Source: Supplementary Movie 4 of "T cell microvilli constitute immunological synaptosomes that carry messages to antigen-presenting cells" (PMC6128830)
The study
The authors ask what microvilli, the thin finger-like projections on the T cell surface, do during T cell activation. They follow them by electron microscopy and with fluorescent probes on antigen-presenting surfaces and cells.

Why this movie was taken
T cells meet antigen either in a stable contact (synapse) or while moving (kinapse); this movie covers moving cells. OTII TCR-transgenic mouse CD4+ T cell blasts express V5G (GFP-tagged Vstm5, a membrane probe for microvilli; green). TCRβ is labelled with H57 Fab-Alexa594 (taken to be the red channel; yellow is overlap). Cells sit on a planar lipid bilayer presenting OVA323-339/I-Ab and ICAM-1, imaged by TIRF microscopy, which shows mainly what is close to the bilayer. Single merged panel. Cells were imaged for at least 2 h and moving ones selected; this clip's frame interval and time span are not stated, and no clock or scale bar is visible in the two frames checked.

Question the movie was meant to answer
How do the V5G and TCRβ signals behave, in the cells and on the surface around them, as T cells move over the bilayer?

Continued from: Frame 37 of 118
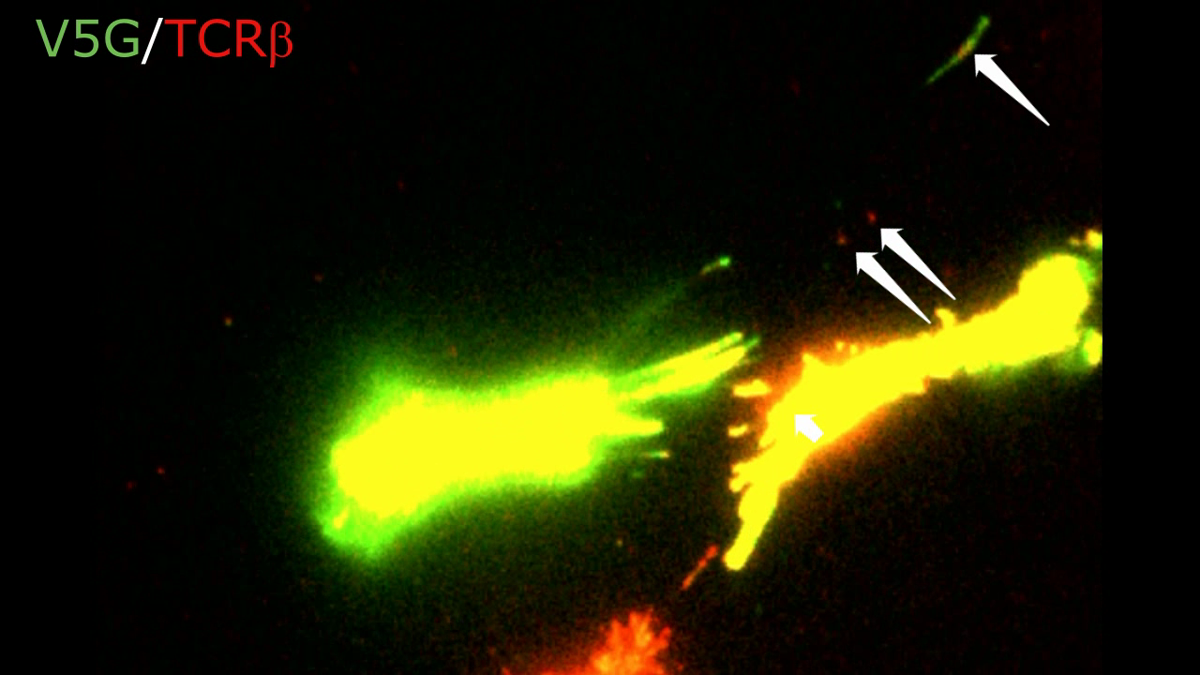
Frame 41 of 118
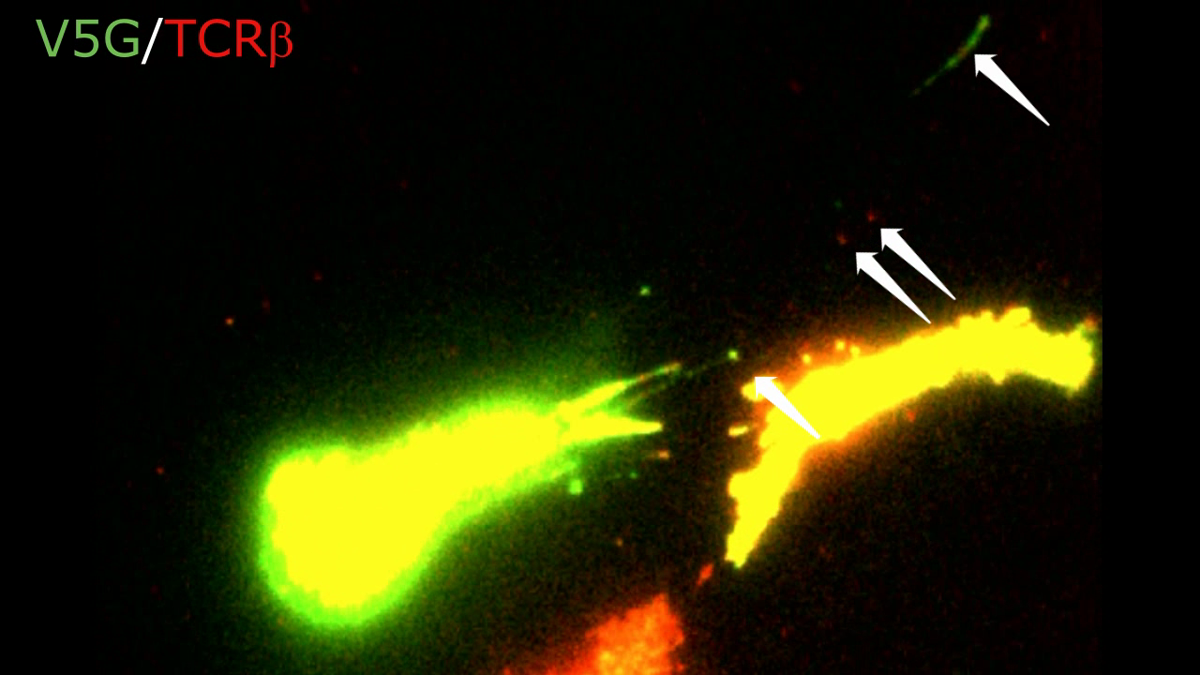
The neighbouring T cell steers by bending its front into a new arm with a V5G-rich rim, then gathers that arm into a broad front as its body moves away from its old contacts. The rear now unloads several fibres. The upper one shows as a continuous V5G thread at mid-interval, probably stretched flat against the bilayer. It then fades, leaving a V5G dot nearer the cell than the old tip, so that dot has been dragged and may still be tethered. The middle bundle thins to a faint beaded thread ending in a V5G-rich dot, with TCRβ nearer the cell, probably close to breaking.

The TCRβ dot left by the lower fibre holds still, and so does the faint V5G dot at the upper fibre's old anchor, which has no detectable TCRβ. Both lie on ground that was bare before this cell arrived, so they are good candidates for lasting deposits, one receptor-rich and one V5G-bearing. The brighter TCRβ dot beside them was already there and is not evidence of release. The far thread lengthens toward the tail and shortens again around its fixed outer end, so its earlier shortening did not by itself prove severing; its free part probably moves in and out of TIRF range.

The central cell drops its upper front lobe and redirects along the lower one, its rear still anchored.

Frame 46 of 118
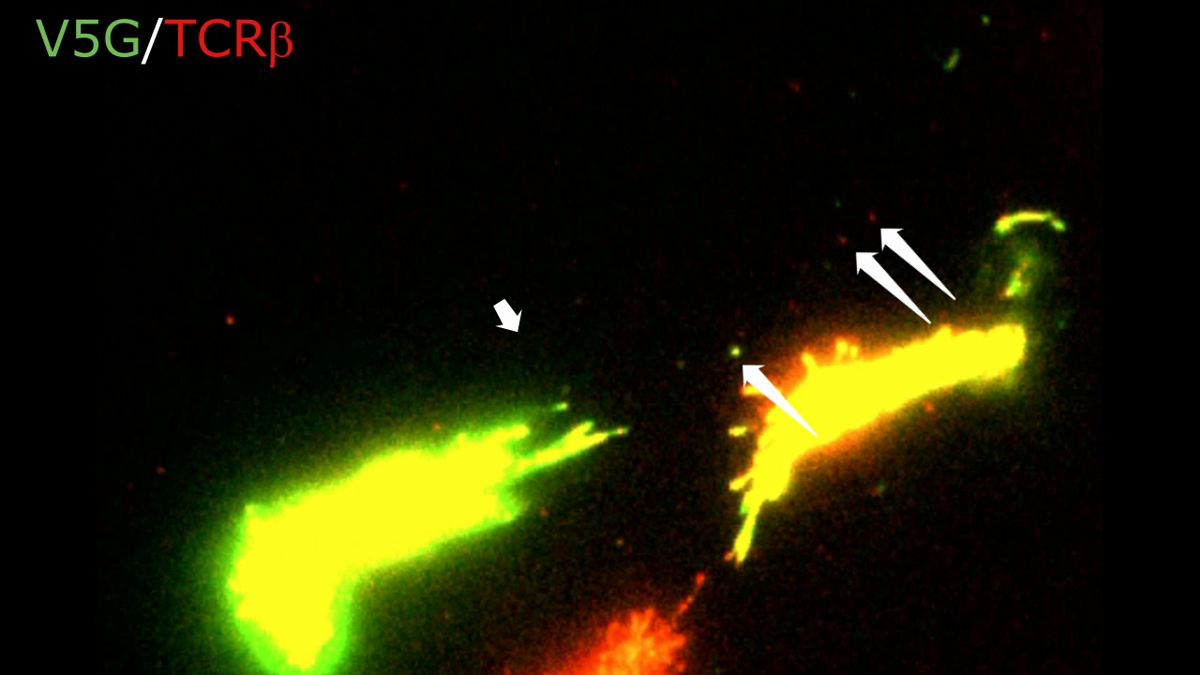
The neighbouring T cell breaks another rear fibre and leaves its tip behind. The beaded thread still reaches the V5G-bearing dot at first, then is lost while the dot holds its place, and the other rear fibres draw in as the front swings aside. This dot carries TCRβ as well as V5G, so microvillar membrane can apparently stay together with its receptor; three frames without a bridge support a deposit but do not prove it. A neighbouring fibre recoils too, and a faint TCRβ dot with little V5G appears where its TCRβ-bearing outer end lay. The other V5G dot slid steadily back to the cell flank, so it was tethered. The older TCRβ dots still hold.

The far thread shrinks to two separate V5G-bearing pieces, probably by fragmenting, although part may have lifted.

The central cell withdraws its arm, then touches down beyond it as an arc carrying both markers, separated from the footprint by a dim zone. This suggests a lamella reaching over the bilayer and contacting first at its rim. Its rear thins but remains anchored.

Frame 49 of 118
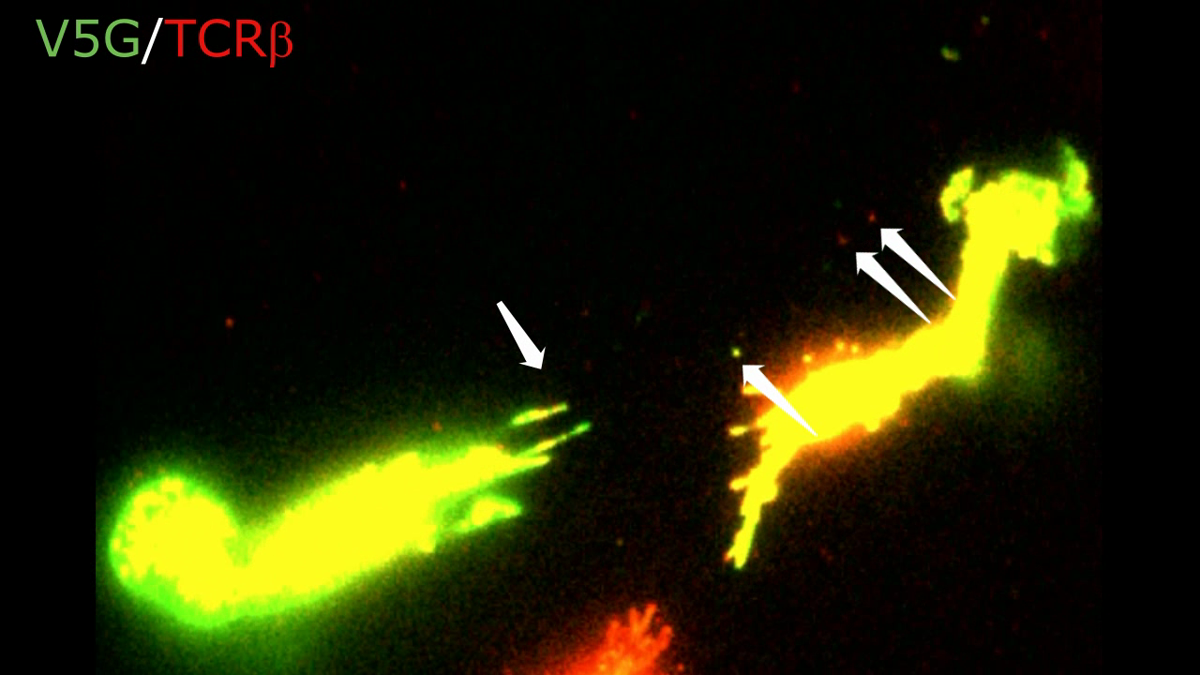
The central T cell turns its first-touch rim into a working front. The dim zone behind last frame's arc fills with both markers within one frame, supporting rim-first contact. The lobe then opens into a V5G-rich, TCRβ-poor crescent with gaps, and its middle gains TCRβ while V5G-rich flaps persist at either side. Again, receptor seems to join new membrane late. The old front corner withdraws, and several flank fingers become dots carrying both markers as the edge recedes, though hidden necks may still hold them. Its rear stays anchored.

The neighbouring cell redirects abruptly, replacing its former front with a rounded lobe rimmed by V5G and speckled with TCRβ. At its rear, one fibre recoils partway, then its tip holds, probably on another adhesion; another keeps its tip in place but now looks cut off from the body.

The deposit beside the central cell keeps both V5G and TCRβ and has not moved in three more frames without a bridge, strengthening the case that a piece of receptor-bearing membrane was released. The TCRβ dot left by the earlier lower fibre also holds. The TCRβ-rich cell draws in its beaded strand without leaving an obvious trail.

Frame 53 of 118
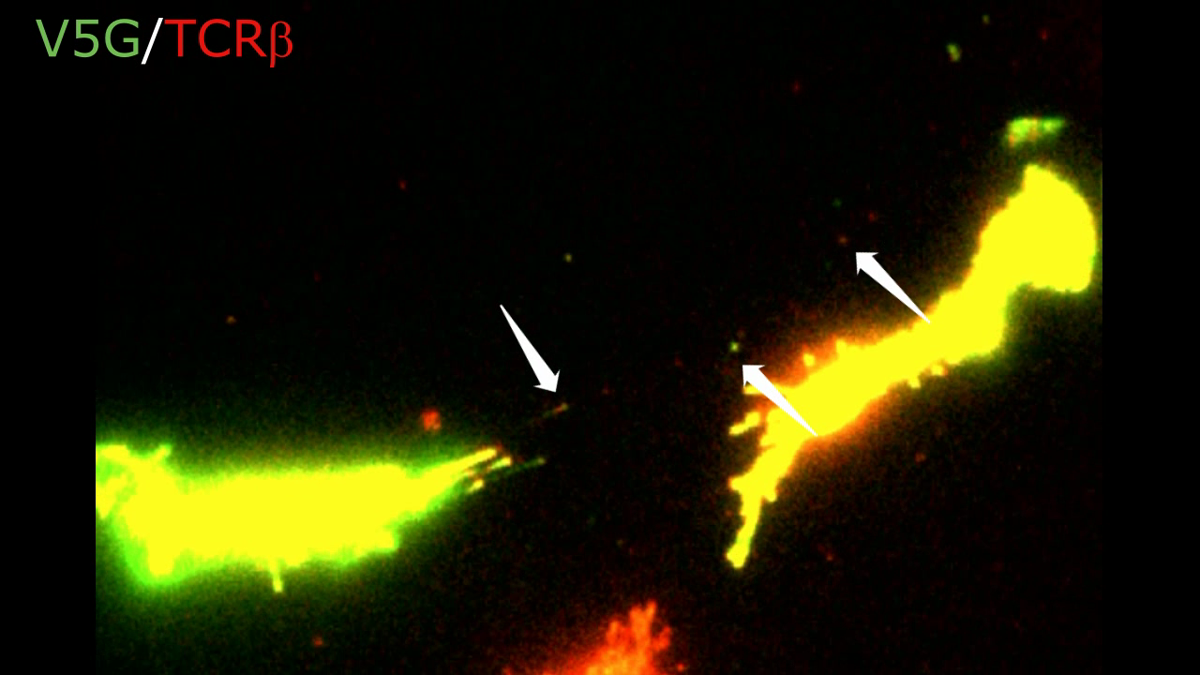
The neighbouring T cell pulls its rear inward, and one fibre leaves its tip behind. The upper fibre loses most of its shaft signal within one frame, while its tip, carrying TCRβ with some V5G, holds the same spot. A trace of V5G/TCRβ still trails cellward, so this is a deposit in the making, not a proven break. The adjacent V5G-tipped fibre slides back with the body, suggesting its adhesion failed first. A flank finger broadens into a flap carrying both markers, then vanishes in one frame without residue, probably reabsorbed or lifted. A TCRβ-rich clump beside the cell appears too suddenly to assign an origin.

The central T cell's V5G crescent spreads and fills with TCRβ over two frames. A V5G-rich patch then appears ahead of the lobe, probably another rim-first contact, though it could be a remnant of the partly withdrawn front. Its rear remains anchored.

The deposit beside the central cell hops once by a little less than its own width, both markers moving together, as expected of one small membrane piece that shifts on its bonds. The older TCRβ dots stay put but look fainter.

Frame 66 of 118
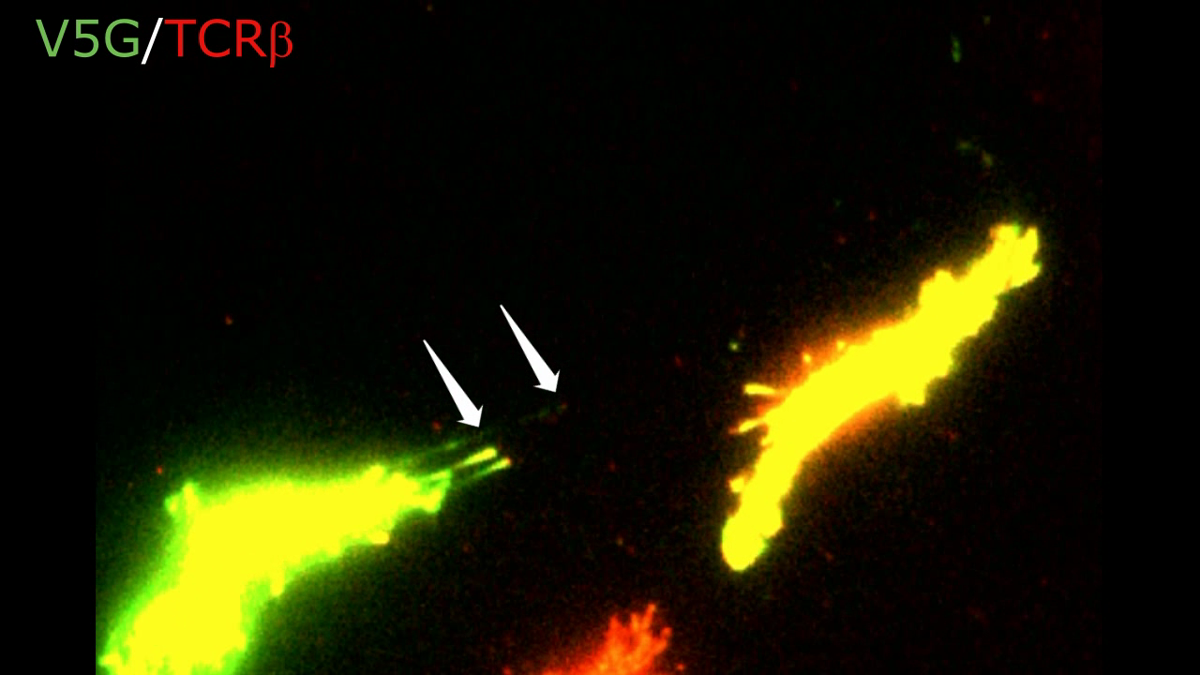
The neighbouring T cell turns by splitting and choosing: it withdraws its old front, forks into two V5G-rich, TCRβ-speckled arms, then pours its body into the lower one. As its rear recedes, two fibres keep their tips at earlier positions and emerge as separate, V5G-bearing shafts, so tip adhesion again outlasts body retraction. Beyond them, the upper fibre's old tip holds its place but dims to faint V5G/TCRβ beads. This supports a small deposit, although the row of beads could still hide a tether.

The central T cell spreads a V5G-rich flap that gains no visible TCRβ before withdrawing, then collapses its front. A V5G-tipped spike lengthens there and seems to break away, but within two frames it has broadened into a slab with both markers and merged with the front. It was still part of the cell, and the gap was probably membrane arching out of TIRF range. Its rear stays put but broadens as nearby fingers merge.

The deposit carrying both markers and the faint older dots still hold, whereas the TCRβ clump beside the neighbour largely vanished at once, so most of it was probably not bound to the bilayer.

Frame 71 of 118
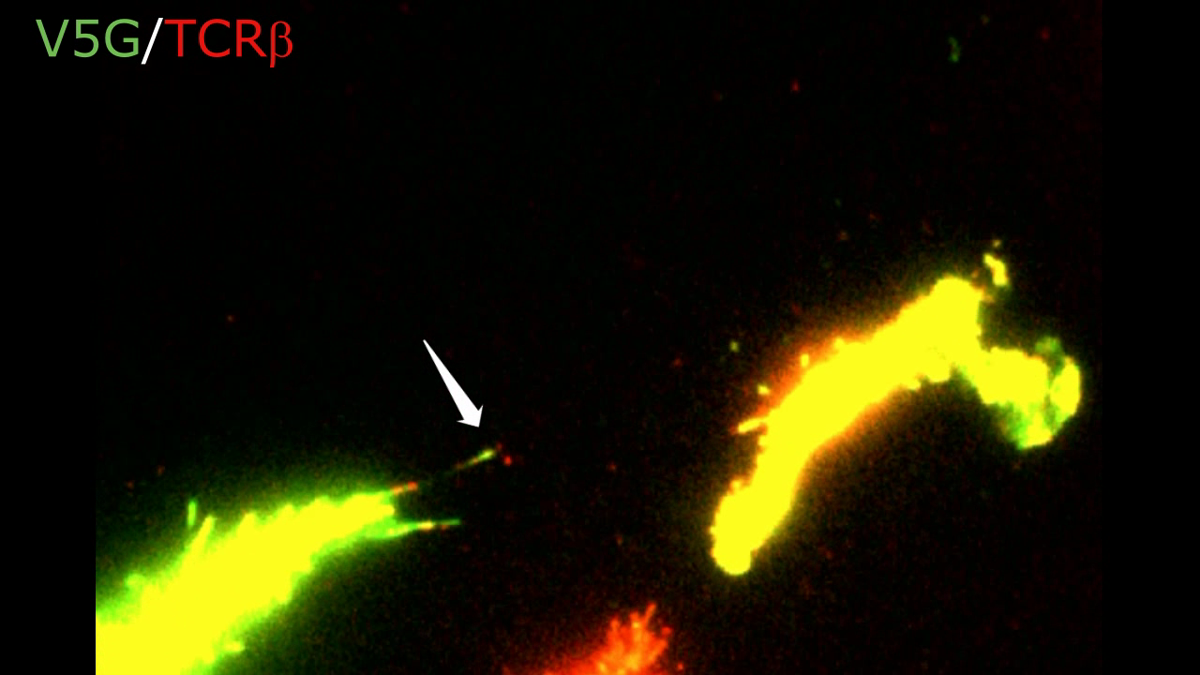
The neighbouring T cell is breaking rear fibres whose tips outhold the rest of the membrane. Both tips stay put while the shafts thin and the body advances. The lower fibre's V5G-bearing end then pulls back, leaving a TCRβ dot at its old anchor, probably receptor still bound to pMHC. The upper fibre also opens a gap, leaving a tip and short shaft with V5G and TCRβ beyond a TCRβ-bearing stub on the cell. Both remnants are recent, and the upper one could keep a tether outside TIRF range. The faint beads I favoured as a deposit almost vanished at once, so they do not support lasting release.

The central T cell tests a separate V5G/TCRβ contact ahead of its front, abandons it, and redirects sideways into a lobe with a patchy V5G-rich, TCRβ-poor edge. Its withdrawing old front leaves fragments carrying both markers, too new to call stable. Its rear remains essentially anchored.

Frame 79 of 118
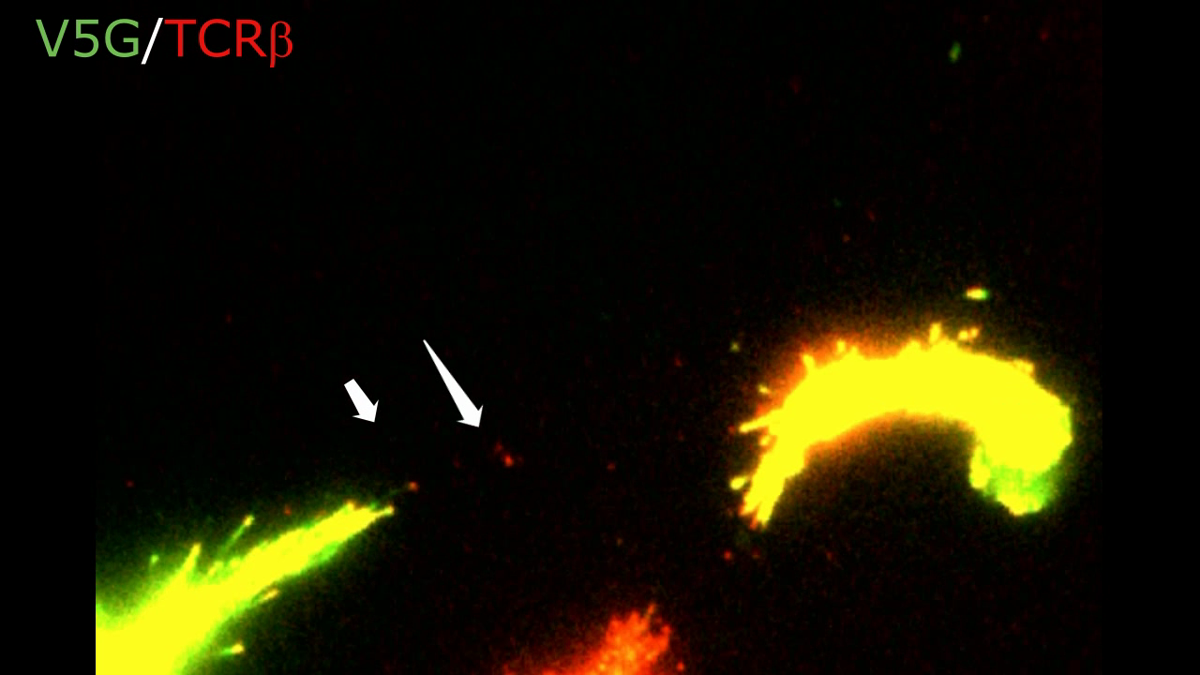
The neighbouring T cell keeps pulling its rear off the bilayer, and TCRβ is what stays. Its upper fibre's V5G-bearing shaft disappears within two frames, while two TCRβ dots hold their place at the old tips on ground that was bare before this cell arrived. The tail later withdraws from a TCRβ-rich tip and leaves another dot, which a faint V5G thread still seems to join. The V5G shaft I described as a remnant was therefore not a lasting deposit. Receptor clusters probably remain on pMHC, in small membrane pieces, while most microvillar membrane recoils or lifts; V5G below detection is also possible.

The central T cell partly releases its long-anchored rear: the tip narrows and frays into fingers, then draws in, leaving small TCRβ dots in its old footprint. Its front collapses, then regrows at a new angle with a V5G-rich, TCRβ-poor edge, bending the body into an arc. Beside the abandoned front, a piece carrying both markers persists but changes shape, so it could still be tethered.

The deposit beside the central cell's flank holds, still with both markers.

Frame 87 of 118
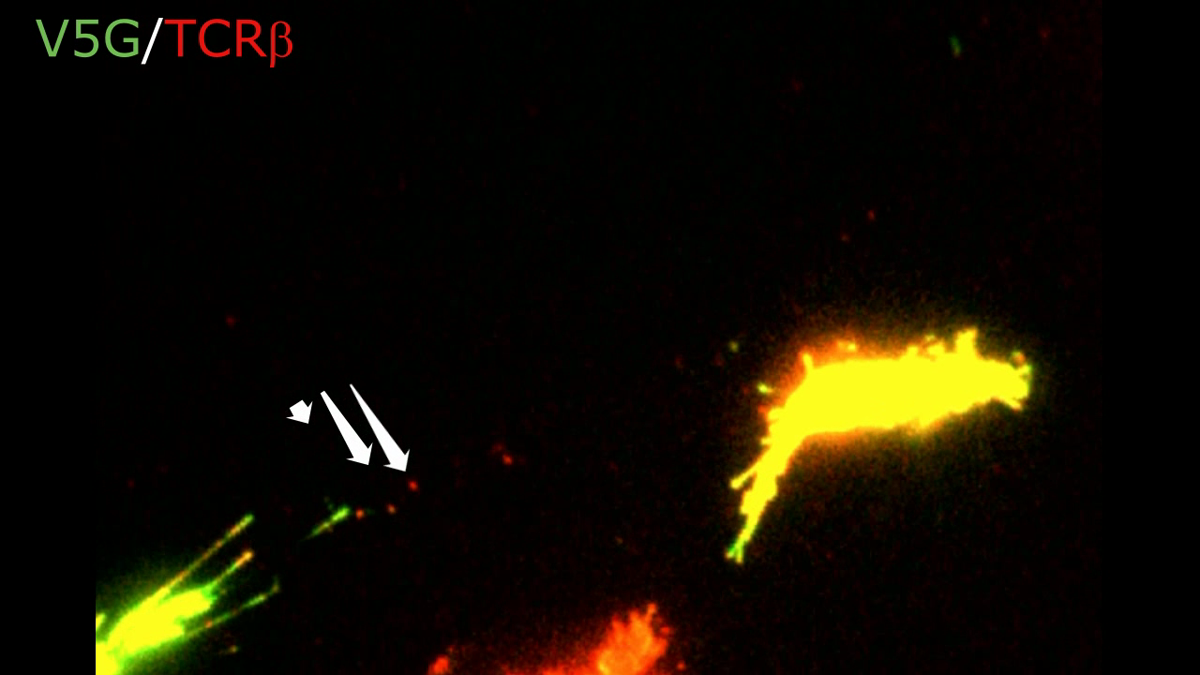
The neighbouring T cell is unloading its rear one fibre at a time, leaving TCRβ at the points of attachment. Its broad tail quickly thins into separate strands. One TCRβ dot remains where the tail ended, another sits farther along its line of retreat, and the earlier dot beyond them holds but has lost most of its V5G while keeping TCRβ. Just cellward, a V5G-rich shaft segment has lost its visible bridge, probably because the fibre is breaking, though the gap could be lifted membrane. Other flank fingers keep their tips in place and stretch into long V5G/TCRβ shafts as the body leaves, as expected if adhesion is concentrated at microvillar tips.

The central T cell replaces its V5G-rich lobe with a straighter, forked front that fills with both markers, then retracts. The piece beside its old front vanishes, so it was not a lasting deposit. Its partly released rear lengthens again into a narrow, V5G-rich process and regains its old ground.

The older TCRβ pair persists, and so does the deposit with both markers beside the central cell.

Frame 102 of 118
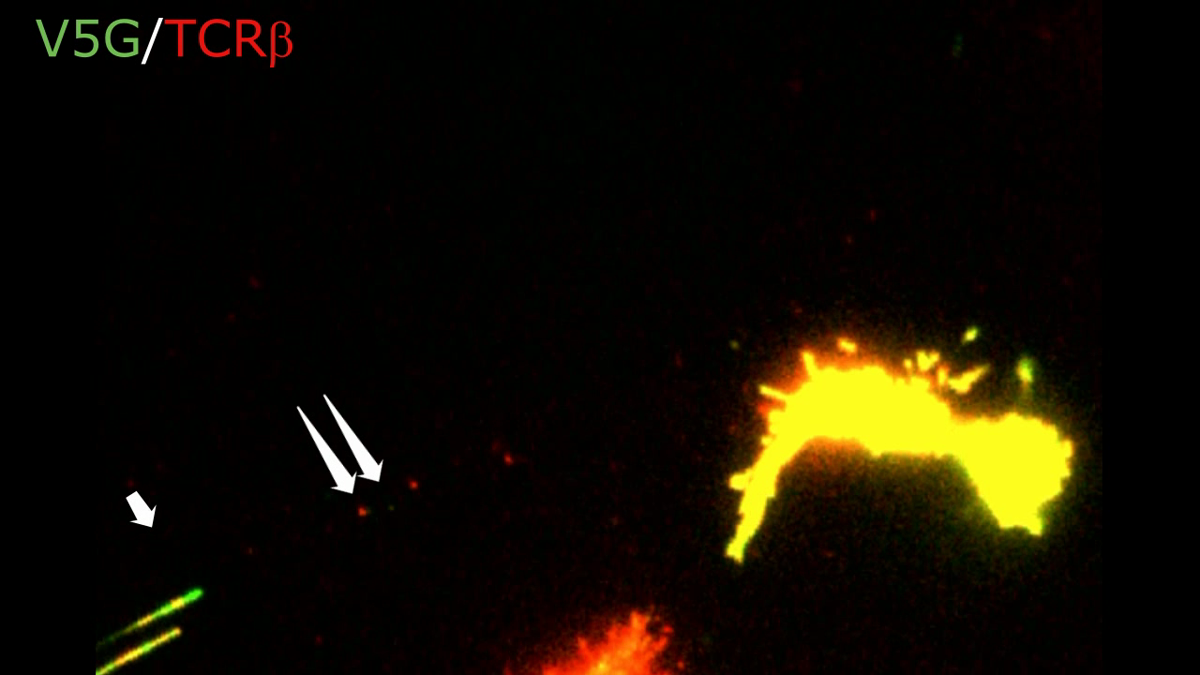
The neighbouring T cell strips itself from its rear contacts as it leaves view, and again TCRβ outlasts V5G. The isolated V5G-rich shaft vanishes almost at once, while TCRβ dots beside it hold, probably as receptor still bound to pMHC; one dims to a faint V5G trace. Not every anchored tip deposits: several long fibres hold their tips in place for many frames, then let go and leave no detectable V5G or TCRβ. Two long fibres carrying both markers remain near the edge, tips fixed, after the body has gone. The cell lies out of view, so they may still join it.

The central T cell collapses its front into fingers and turns by reaching over the bilayer. A faint V5G haze and a small contact come first, then a detached-looking lobe with both markers and a V5G-rich edge. The gap closes over the next four frames, so the lobe was probably this cell's own arm arching above TIRF range. The arm broadens, then withdraws its V5G-rich end. One old finger loses its shaft while its tip holds, a possible deposit. The rear holds, and the deposit beside this cell persists but dims in both markers.

